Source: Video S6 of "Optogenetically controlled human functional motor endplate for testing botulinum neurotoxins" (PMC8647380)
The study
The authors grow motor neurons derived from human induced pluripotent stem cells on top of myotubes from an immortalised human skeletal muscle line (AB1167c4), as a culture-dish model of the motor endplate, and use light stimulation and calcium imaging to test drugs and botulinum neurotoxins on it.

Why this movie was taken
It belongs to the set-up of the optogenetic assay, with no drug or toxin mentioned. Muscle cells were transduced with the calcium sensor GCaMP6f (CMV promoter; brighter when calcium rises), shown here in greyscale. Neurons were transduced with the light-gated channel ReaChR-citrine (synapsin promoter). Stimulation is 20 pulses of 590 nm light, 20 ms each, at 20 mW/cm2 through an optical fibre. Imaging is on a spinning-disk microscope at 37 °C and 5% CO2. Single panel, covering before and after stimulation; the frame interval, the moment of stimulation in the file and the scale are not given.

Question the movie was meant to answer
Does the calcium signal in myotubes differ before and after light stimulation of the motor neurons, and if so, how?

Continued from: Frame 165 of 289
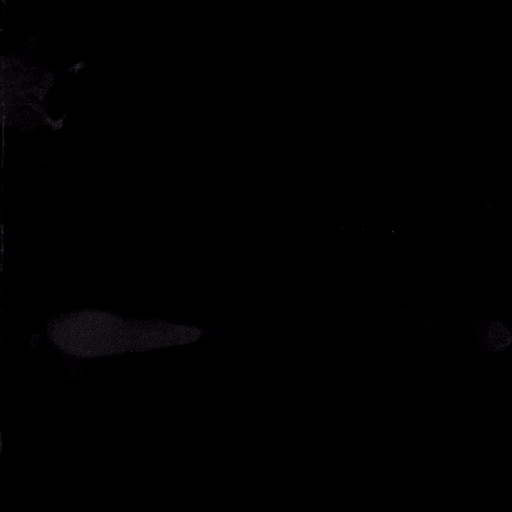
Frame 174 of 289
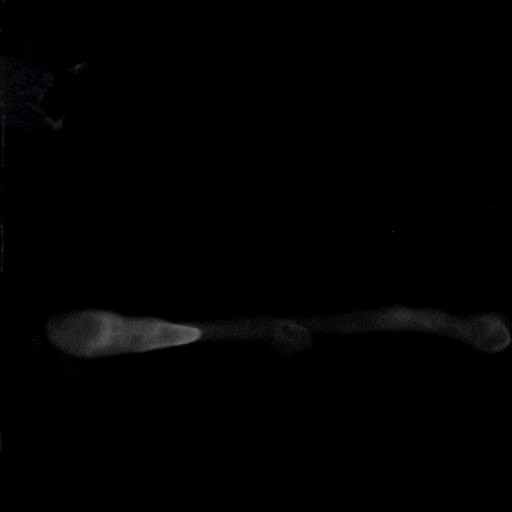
The muscle keeps firing, with three rises that grow in strength and are unevenly spaced. The first is faint, at the swollen myotube's tip, four frames after the last event. The second builds over two frames, from the tip into the far stretch and end cell, and comes four frames later. The third, two frames after that, is strong along the whole line. Each falls back to the resting GCaMP6f glow, and the branched cell stays steady. The spacing is no more regular than before, so it does not favour paced ReaChR-driven acetylcholine release over spontaneous bursting. I count about sixteen rises since the caption ended, still within the 20 pulses; firing well beyond that would need another source.

Stronger release could explain the growth, but the faint rise lights the tip and far stretch, the regions that settled last after earlier events, so it may be the tail of an event whose peak fell between frames. The second rise was caught climbing, tip first, which suggests that release there can lead. The fibre shows no clear contraction, and its resting glow is about a quarter dimmer than when the caption ended, probably from slow bleaching.

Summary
In this human motor endplate model, light should open ReaChR in motor neurons, whose acetylcholine depolarises the myotubes; Cav1.1 and RyR1 then release stored calcium, which GCaMP6f reports. The neurons, pulses and transmitter are not visible, so the frames show only the muscle's side.

Before the stimulation caption (frames 109 to 117), the muscle was already firing repeatedly. Whole-line or partial rises are visible near frames 4, 20, 34, 46, 67, 75, 93 and 102. In about 60 of these first 108 frames a straight-edged blank area covers the muscle, for a reason the movie does not give. The end cell's edge stays exposed beside it and brightens near frames 16, 40, 44, 53, 56, 61, 69, 77, 89, 98 and 107, so about eleven more rises were probably hidden. The even glow first seen at frame 58 is resting sensor signal, made visible by a display change.

One modest rise comes during the caption (frame 114) and a strong one as it ends (frame 118). About sixteen rises fall between frames 118 and 174, mostly two to seven frames apart, each cleared within one to three frames, as SERCA reuptake would produce. My notes stop there, but firing continues to the end of the file, with about 26 more rises that become weaker.

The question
Only weakly. Counting visible rises alone, firing seems to jump from eight in 108 frames to sixteen in 57. The blanked frames make that comparison unfair. Including the end cell's edge, I count about ten rises in frames 58 to 108 (2 per ten frames), against about 2.8 per ten frames from 118 to 174 and 2.3 from then to the end. The rise in rate is therefore small and possibly temporary. Spatial pattern and size overlap before and after (compare frames 93 and 174), the rhythm is not regular, and about 42 rises follow the caption, more than the 20 pulses.

The movie is compatible with light-driven transmission but does not prove it. Pulses are unmarked, the frame interval is unknown, and there is no unstimulated control. In the companion recording (Video S7), tubocurarine-treated myotubes show no rise after the light caption, which fits a need for nicotinic receptors, but they were already quiet before the light. Spontaneous firing in such co-cultures is itself usually neuron-driven and stopped by nicotinic blockers (PMC7909653), so baseline and evoked activity may share one synaptic route.

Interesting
1. The myotube's tip and midportion band usually rise most (frames 3 and 174), although its resting glow is nearly even (58 and 139). Release machinery may be concentrated there, or receptors may cluster nearby. I am fairly sure of the pattern and unsure of the cause. Faster imaging, then staining for RyR1, Cav1.1 and acetylcholine receptors, would test this.

2. The swollen myotube, the stretch beyond and the rounded cells activate together, before and after the caption. They could be one fibre, coupled cells or cells with shared input. I am confident of the joint rise at this frame rate only. Dye transfer, gap-junction block and tubocurarine would separate these.

3. The strongest rises move the muscle: near frames 46 and 148 the far stretch straightens and the end cell is drawn inward, while the swollen part stays fixed. I am confident of the movement. It may need high calcium, or the swollen part may be poorly organised or firmly attached. Sarcomere staining and transmitted-light imaging would help.

4. The small body at the blunt end begins to dim around frame 100, before the caption, and is almost gone by 174, so it is not a steady reference. It could be a detaching or dying cell, debris, or something bleaching or leaving focus. A viability dye and z-stacks would help.

